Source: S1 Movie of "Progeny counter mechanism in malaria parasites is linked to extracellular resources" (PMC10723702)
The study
The authors use super-resolution (Airyscan) live-cell microscopy to follow individual Plasmodium falciparum and P. knowlesi parasites growing in cultured human red blood cells. They measure nuclear multiplication, timing and cell size to ask what sets the number of daughter cells a parasite makes.

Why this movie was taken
It is part of the basic description of nuclear multiplication in P. falciparum. The parasites are strain 3D7 carrying an episomal plasmid for histone H2B tagged with GFP, which labels nuclear chromatin. No drug or nutrient treatment is mentioned for this movie. Left panel: GFP alone, in grey. Right panel: brightfield, showing the red blood cells, with GFP in green. Each frame is a maximum intensity projection of 21 slices 0.3 µm apart. One frame per hour for 14 h; the clock is printed in the frames. Image size is 15 x 15 µm (presumably each panel); no scale bar is visible.

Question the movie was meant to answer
How do the number, shape, brightness and position of the labelled nuclei, and the host cell around them, change over time, and when?

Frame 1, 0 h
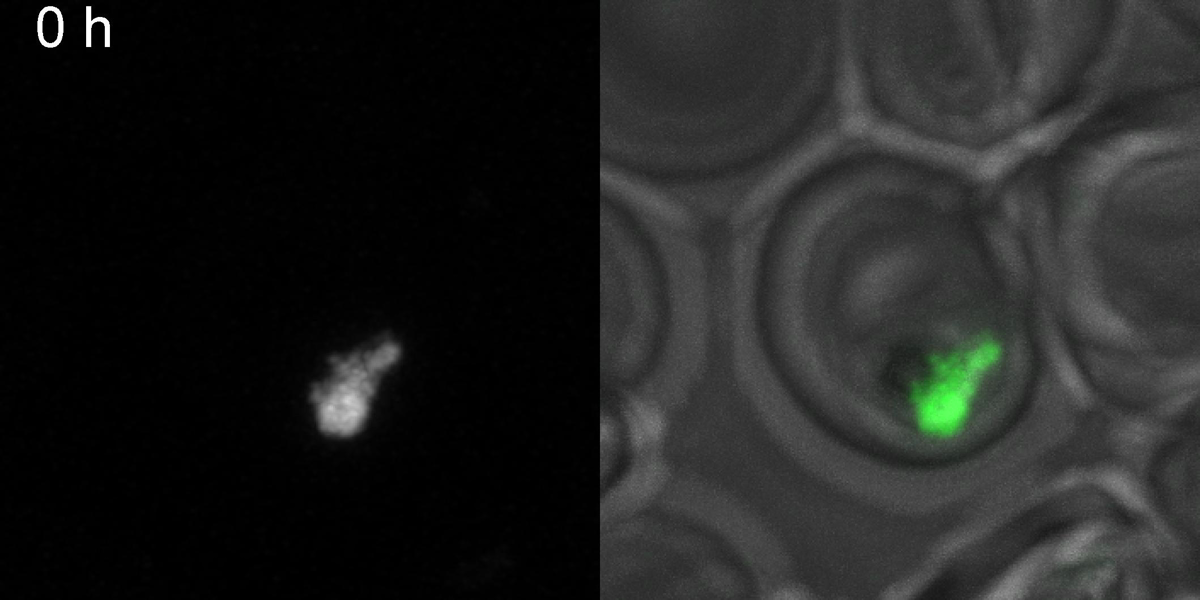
A single *Plasmodium falciparum* parasite is growing inside a human red cell, probably as a late trophozoite at or near the start of schizogony. It lives in a vacuole, digests haemoglobin and packs the freed haem into inert haemozoin crystals, probably the dark patch beside the chromatin. From other work, blood-stage parasites multiply nuclei before dividing the cell: rounds of DNA replication and mitosis occur within intact nuclear envelopes, and nuclei sharing one cytoplasm can divide out of step (PMC9980825). Only at the end does the plasma membrane wrap each nucleus into a merozoite, and the host cell bursts. H2B-GFP, carried in chromatin, lets the experiment follow how many nuclei form, and when.

At this point the parasite has one dense chromatin mass about 1.3 µm across, joined to a dimmer, grainy extension reaching roughly 3 µm in all. I read this as one nucleus. The extension could be an irregular nuclear lobe or chromatin stretching toward a first division; the signal drops steeply at its edge, so a large pool of tagged histone in the cytoplasm is unlikely. The projection flattens depth, so overlapping nuclei cannot be excluded. The host cell keeps a smooth, intact outline about 7 µm wide, and the chromatin sits off-centre near its edge. The neighbouring red cells show no comparable H2B-GFP signal.

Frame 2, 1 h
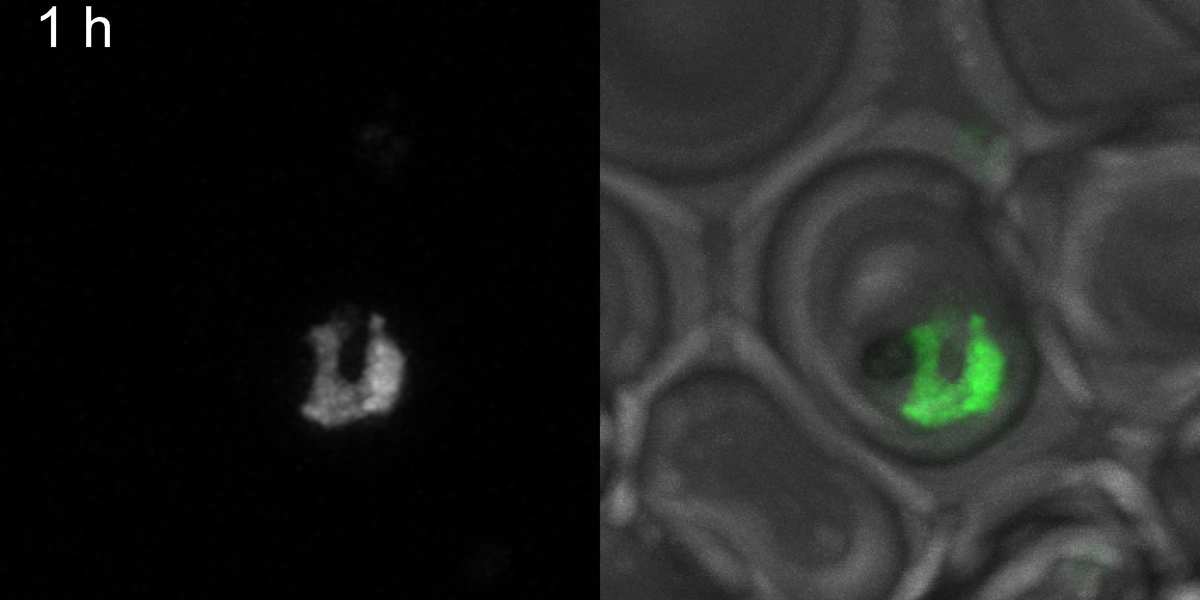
The parasite has reshaped its chromatin within an hour without yet producing two clearly separate nuclei. The H2B-GFP signal, previously a dense mass with a tapering extension, now forms a U about 2.6 µm wide. Its brightest part fills the arm nearest the host membrane, while the base and the arm beside the haemozoin are dimmer but continuous with it. The signal-free gap between the arms is probably an organelle or cytoplasm that the nucleus bends around.

The shape suggests one lobed nucleus, or one beginning a first division with its chromatin still joined: the bright arm holds a little over half of the signal, and the base with the other arm holds the rest. Histone spilling into the cytoplasm is less likely, because the signal still ends sharply at the U instead of fading into the rest of the parasite. The labelled area has grown by about two-fifths and its summed signal by about a fifth. Newly made chromatin could add to this, but so could a nucleus turning flatter to the view. Trophozoites are known to change shape, so the bending alone needs no mitosis. The red cell stays intact and similar in size.

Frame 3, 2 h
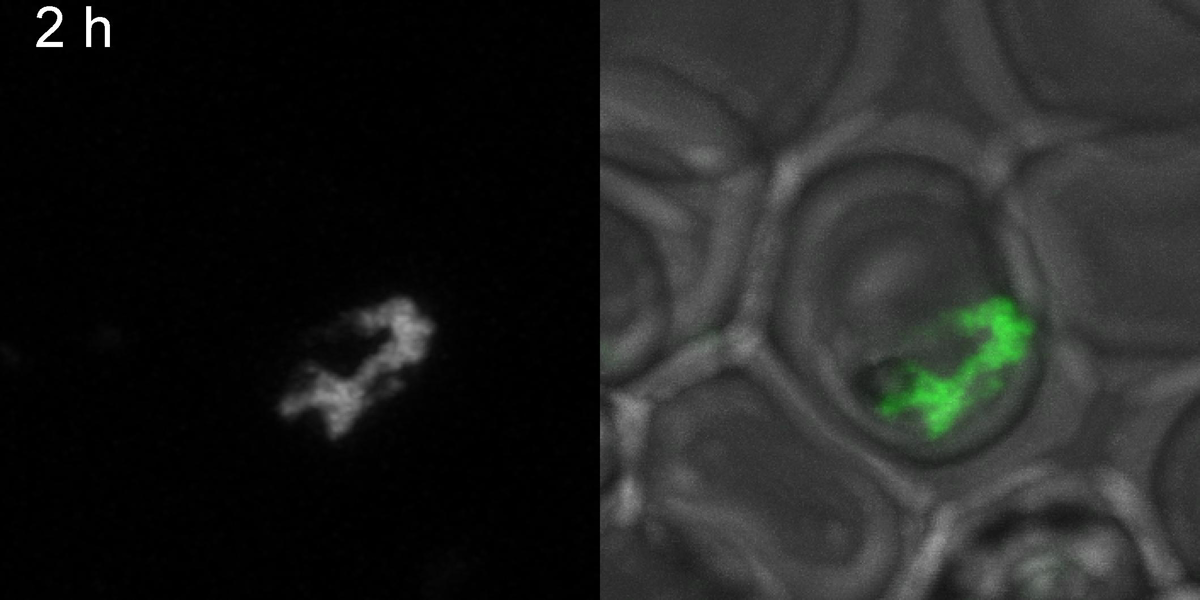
The parasite has drawn its chromatin out into a long, irregular band, which is probably a first nuclear division in progress. The H2B-GFP signal now spans roughly 4.5 µm, up from about 3 µm. Two broader, ragged masses hold similar shares of it, about 54% and 46%, one against the host membrane and one beside the haemozoin. A narrower, dimmer bridge, about 60% as bright as the masses, joins them. Similar shares in two masses are what separating sister nuclei would give.

In Plasmodium, an intranuclear spindle pulls chromosomes apart within an intact envelope, so sister masses can stay connected for a time. However, the outline is branched rather than two compact bodies, and no spindle is labelled, so one lobed nucleus stretched by the moving parasite remains possible. A faint rim closes the dark gap, probably nuclear material bent around cytoplasm or an organelle. The host cell remains intact and similar in size.

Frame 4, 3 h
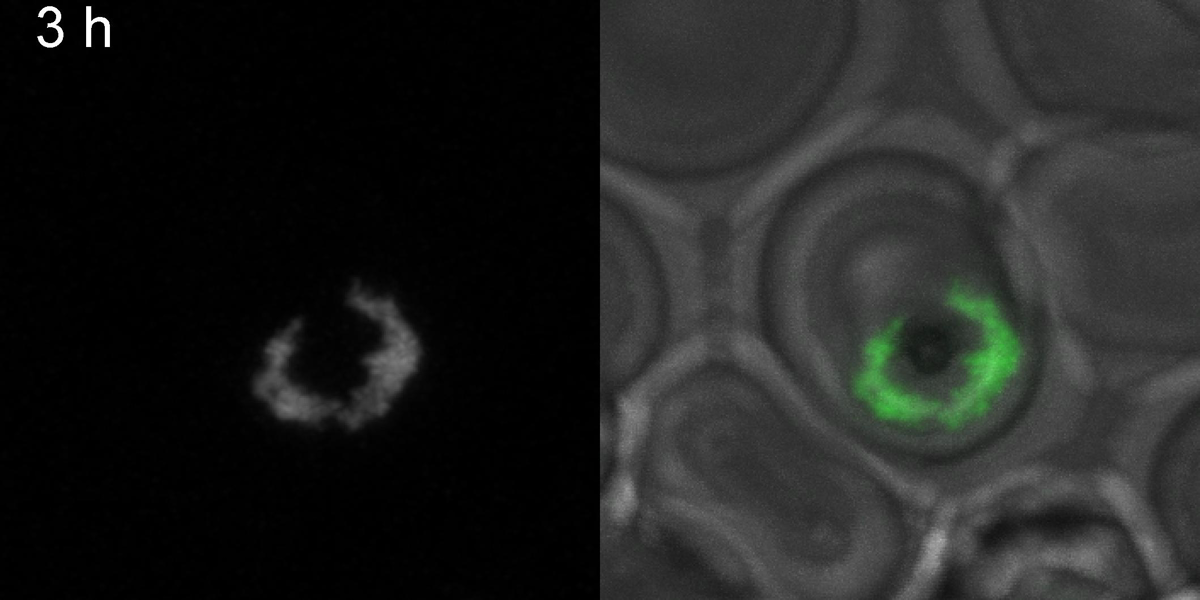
The parasite has wrapped its chromatin around the haemozoin, most likely as two nuclei just formed or nearly parted. The H2B-GFP band has become a horseshoe about 4 µm across, with arms roughly 1 µm thick. The dark crystal mass now lies inside it rather than beside one end, so the histone-free centre is probably the digestive vacuole and its surroundings.

The two broad masses have become arcs that meet at a thin, notched junction, where the signal falls to about half of its level in the arcs; the bridge has therefore weakened since 2 h. The arcs have not rounded up, but this doesn't argue against nuclei. Another *P. falciparum* parasite in the same study, carrying a separate nuclear marker, also held two nuclei as tapering arcs lining the vacuole 1-1.5 h after they parted, while its cytoplasmic marker formed an unbroken, smooth-edged crescent. The notch and steep edges here resemble the nuclei. One nucleus still joined by a chromatin bridge remains possible. The chromatin is about a quarter dimmer on average but covers about a quarter more area, so most of the dimming is material spread more thinly. The host cell remains intact and similar in size.

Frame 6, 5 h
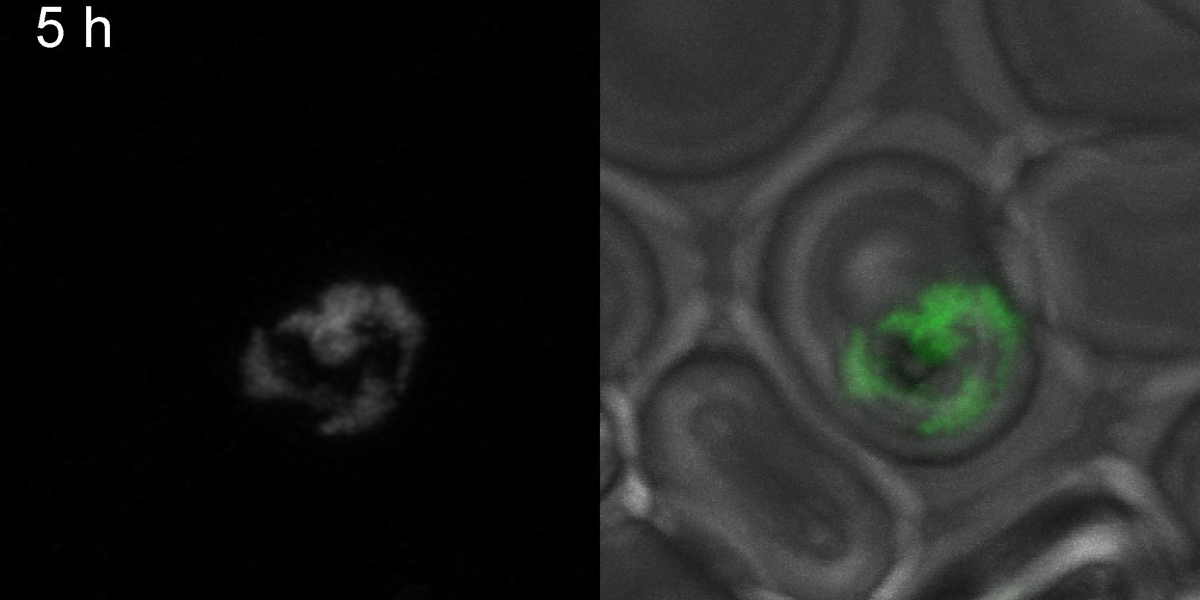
The parasite is probably going from two nuclei to three or four, although I can't yet count them exactly. At 4 h the H2B-GFP signal was two broad arcs with nearly equal shares, one along the host membrane and one across the base, and the junction between them had thinned to about a third of their brightness. This strengthens the case for a completed or nearly completed first division. By 5 h most of the base has emptied. The signal now forms three unequal patches: a large mass with a tongue projecting inward over the haemozoin, a smaller one across the vacuole, and a third joined to the large mass by a thin rim.

Three patches fit out-of-step division, in which one nucleus divides before its sister, and the large mass may hold more than one nucleus. None is compact or sharply bounded, so overlap or lobes could change the count. Material shifting by a micron or more within an hour also shows that the parasite is moving its nuclei around the digestive vacuole as it reshapes. The signal has not brightened, so it gives no evidence of added chromatin, although bleaching could mask some. The labelled area stays about 4.5 µm across, and the host cell is intact.

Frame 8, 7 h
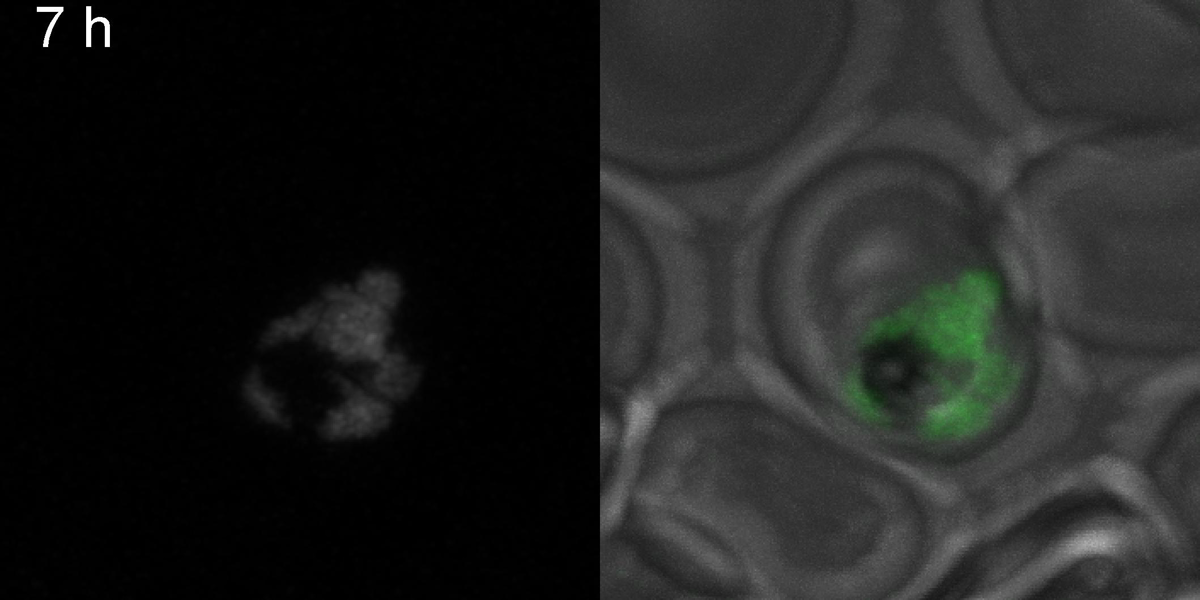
The parasite is now very probably multinucleate, in the middle of schizogony, because its chromatin is breaking into smaller, rounder units. By 6 h the ragged H2B-GFP patches lay around the haemozoin as about five irregular clumps, some still touching. At 7 h most of the signal has gathered on one side of the crystal as a broad mass of smoother lobes about 1-1.5 µm across, separated in places by dark seams, while a thin arc remains on the opposite side. Lobes divided by seams are most likely individual nuclei crowded together after repeated division, at least five in all, but touching outlines and the projection prevent a reliable count.

The haemozoin looks darker and now forms one rounded mass nearly 2 µm wide, consistent with crystals gathering in one digestive vacuole. The nuclei are dimmer, yet their summed signal has changed little since 5 h while their area has grown, so the tag is mainly spread over more nuclear area. Brightness therefore cannot report DNA content. The host cell remains intact, with no sign of merozoite formation.

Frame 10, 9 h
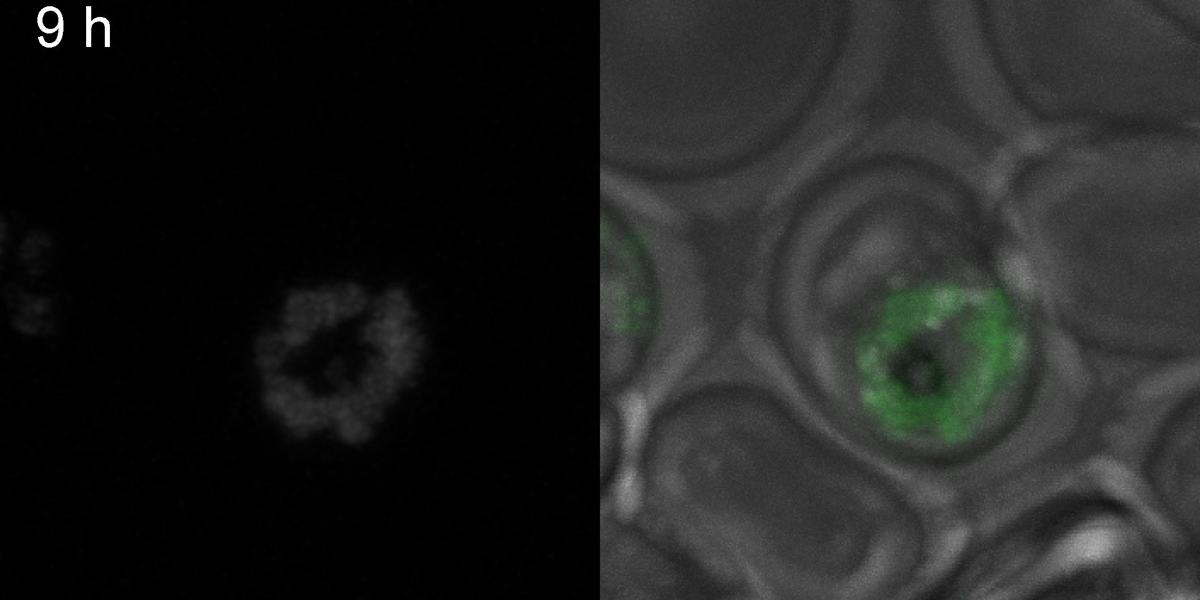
The parasite has spread its nuclei evenly around the haemozoin, which fits a schizont with nuclei arranged around the digestive vacuole. At 8 h the H2B-GFP signal was still lopsided, with one limb along the host membrane and a thinner loop around the crystal. By 9 h it forms an almost closed ring about 4 µm across, with a scalloped edge of knobs up to about 1 µm wide. Several adjoining nuclei are the likeliest reading, but the knobs blur together, so I can't count them. The ring looks continuous probably because nuclei touch or overlap in depth, since the signal still ends sharply at its edge. The big lobed mass of 7 h was therefore a passing arrangement. The nuclei are about a fifth dimmer than at 7 h, but the summed signal is nearly unchanged, so the tag is again mostly spread more widely.

The host cell is intact and no separate merozoites are visible. A neighbouring red cell at the field edge now shows several labelled clumps, probably a second multinucleate parasite that shifted into view, since so many nuclei are unlikely to form within an hour.

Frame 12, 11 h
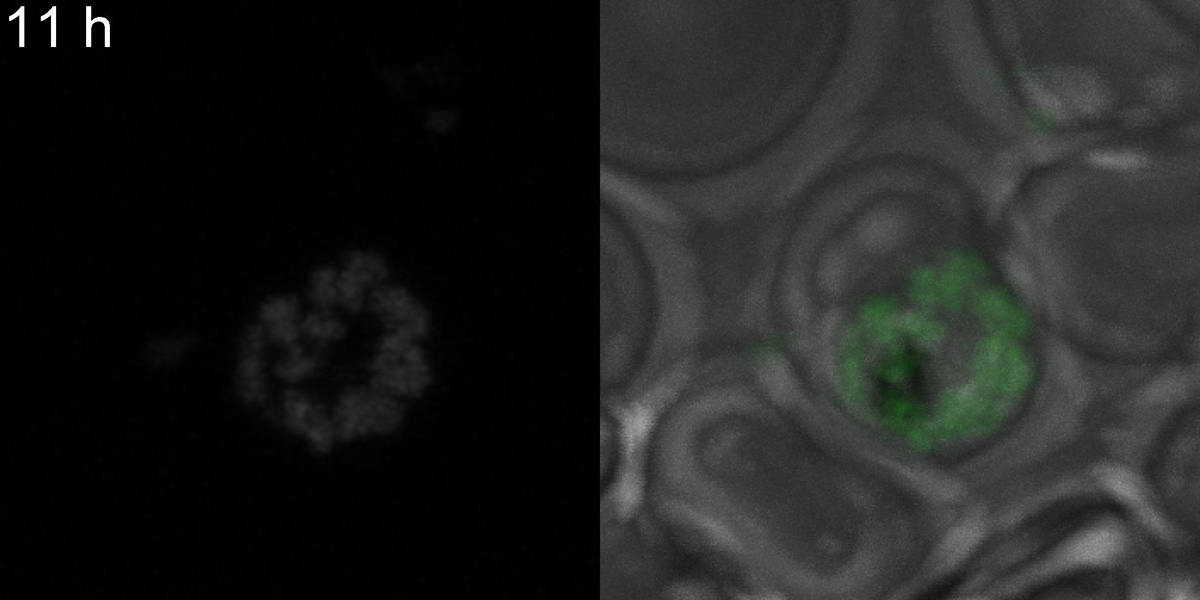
The parasite has probably added nuclei and packed them into smaller, better-separated units, as a late schizont would. At 10 h the H2B-GFP signal was still a ragged, lopsided band around the haemozoin. By 11 h it forms a ring about 5 µm across, up from 4 µm at 9 h, made of roughly a dozen or more knobs about 0.6-0.8 µm wide, some lying inward beside the crystal. Dark gaps now part many of the knobs, as expected for separate nuclei, but overlap still prevents an exact count. Continued division and chromatin compaction, known from late schizogony, could both contribute, but without a membrane marker I can't tell whether merozoites are budding. The host cell remains intact.

The labelled clumps at the neighbouring cell disappeared by 10 h although a red-cell outline remained, so they may have belonged to a passing parasite. Faint labelled patches that then appeared elsewhere, including between red cells, could be drifting parasites, debris or merozoites released nearby; no rupture was seen.

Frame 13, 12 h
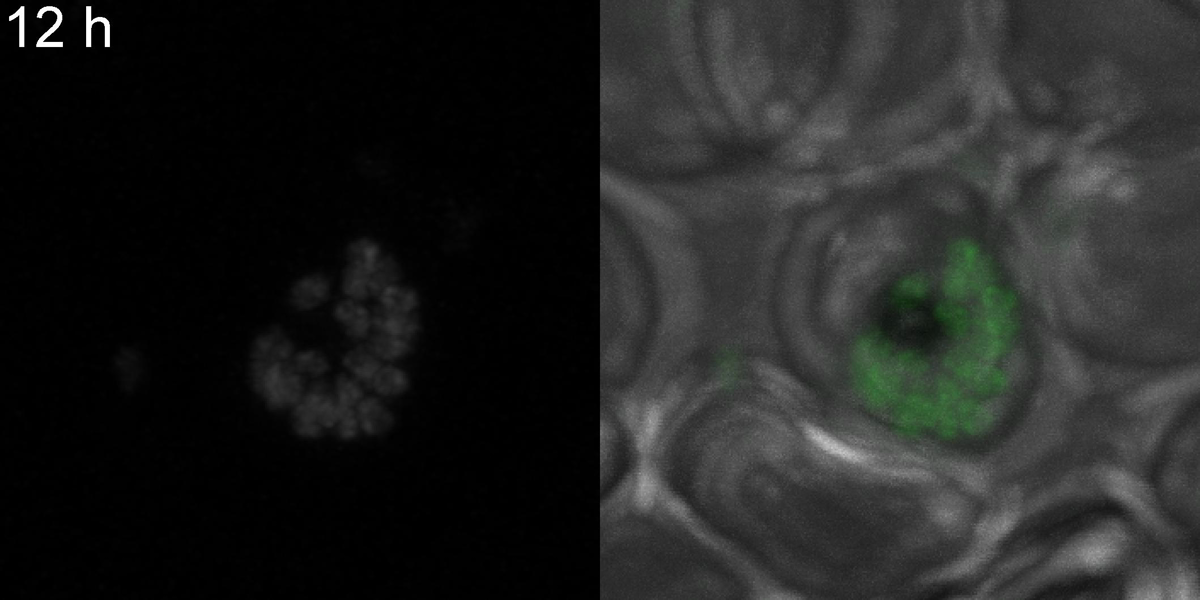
The parasite now looks like a schizont near the end of nuclear multiplication, with its chromatin packed into discrete, rounded nuclei. The ragged H2B-GFP ring of 11 h has resolved into roughly 15-20 bodies about 0.7-0.8 µm across, one standing alone beyond the haemozoin. Some of the smaller knobs at 11 h may have been lobes of irregular or dividing nuclei, so I can't tell how many nuclei were added this hour. In electron microscopy, nuclei are jagged early in segmentation and smoother by its middle, while the last divisions finish out of step (PMC7302870). Segmentation, when membrane encloses each nucleus as a merozoite, is therefore probably under way, but no membrane marker shows it.

The haemozoin, a compact, dark mass about 2 µm wide, has moved more than 1.5 µm toward the middle of the host and lies beside the opening of a horseshoe of nuclei. The host cell is still closed, so egress has not occurred, but its outline has drawn in on the side away from the nuclei, leaving a footprint some 10-20% smaller than earlier. Other work describes the host compartment shrinking in roughly the last ten minutes before egress (PMC3564835), which could be starting here. Pressure from neighbours, which have also shifted, or a change of focus could do the same.

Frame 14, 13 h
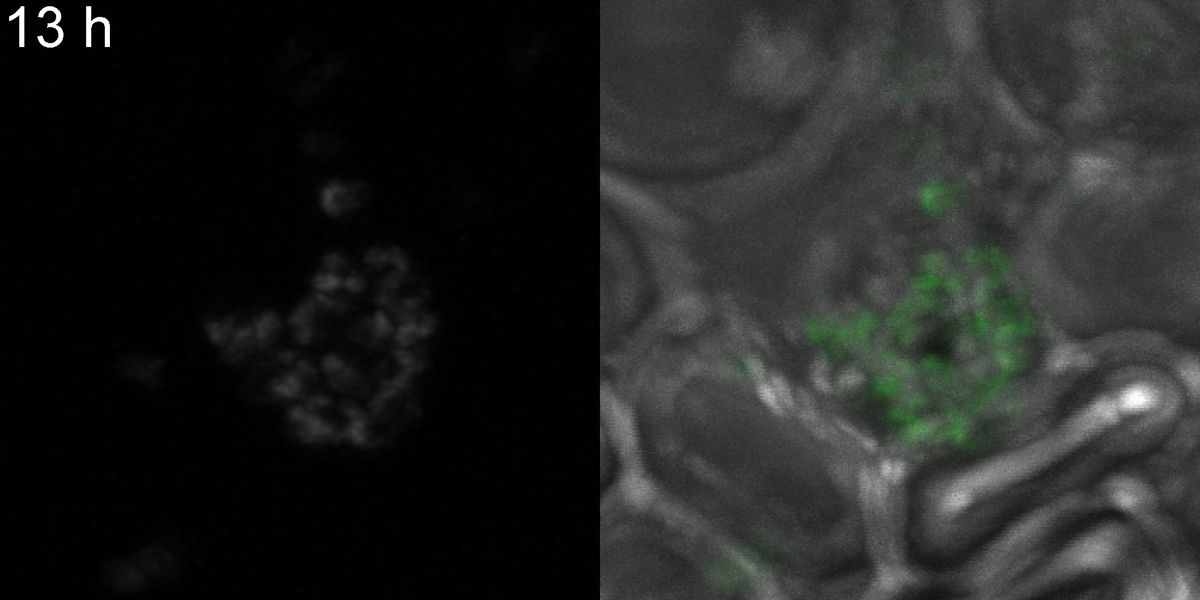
The schizont has probably ruptured its host cell, making egress the main event of this hour. The smooth red-cell outline, closed at 12 h, is gone, leaving a loose, grainy cluster about 6 µm across around the haemozoin. H2B-GFP now marks many small, separated bodies and crescents, and one stands about 1 µm clear of the cluster. These are most likely the nuclei of individual merozoites, which supports my suggestion at 12 h that segmentation was under way.

In other work, proteases break down the vacuole and red-cell membranes, and rupture scatters merozoites within seconds to minutes, so hourly frames miss the act itself. Many here remain clumped, still close to the former host's footprint, perhaps held by membrane remnants or by the residual body, to which some merozoites were still attached when the vacuole ruptured in electron microscopy (PMC7302870). The crescents fit the same study's finding that nuclei become ring- or C-shaped, pressed against the merozoite's sides, after the vacuole ruptures. The finer pieces therefore don't demonstrate another nuclear division; movement between slices could also distort or duplicate nuclei, so I wouldn't count them. Host lysis with incomplete release also remains possible, and no invasion of a neighbour is evident.

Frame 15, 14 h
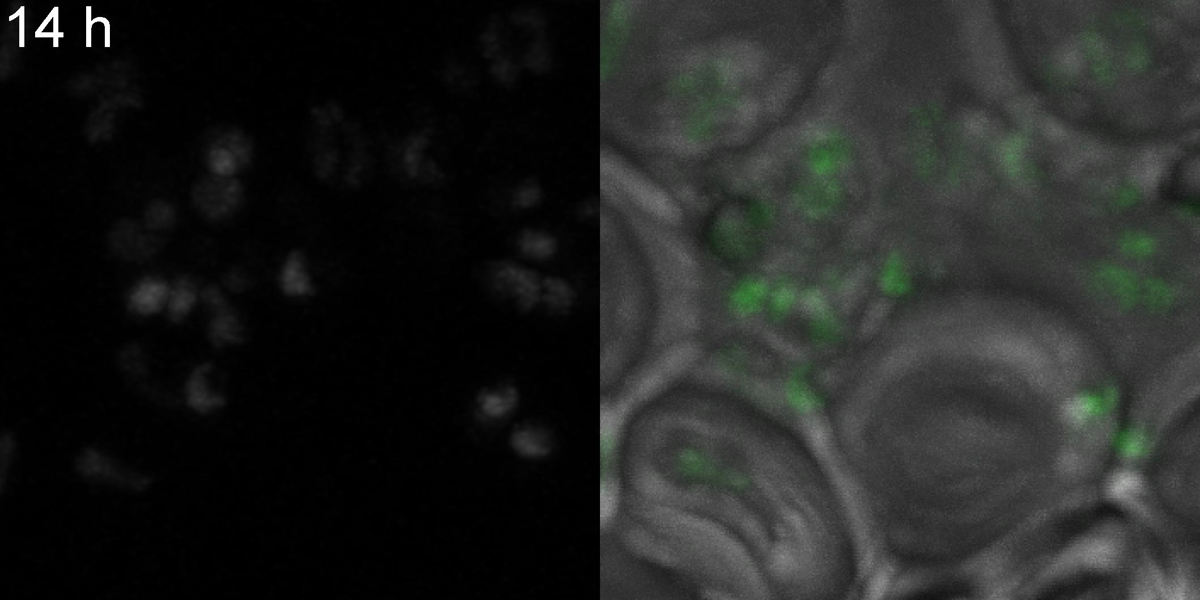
The parasite has completed egress: its compact cluster has broken up, and a biconcave red cell now lies over part of its former site. H2B-GFP marks some 20 bodies scattered across the field, faint ones included; the better-defined ones are about 0.8-1 µm wide, and some are C- or ring-shaped. These are probably free merozoites, each carrying one nucleus, which supports the release I inferred at 13 h and implies segmentation had finished. The curved nuclei show that the crescents at 13 h were probably real nuclear shapes, as described after vacuole rupture (PMC7302870), although movement may have broken some into finer pieces. This isn't a daughter count, because some may have left and others may come from nearby schizonts.

Two bodies sit at the biconcave cell's rim, and patches overlie other red cells, including an elongated one within the folded cell below. In other work, merozoites invade within minutes, so some may be attached or newly internalised; the projection can't distinguish this from overlap. The dark round body among the scattered merozoites may be the residual body with its haemozoin.

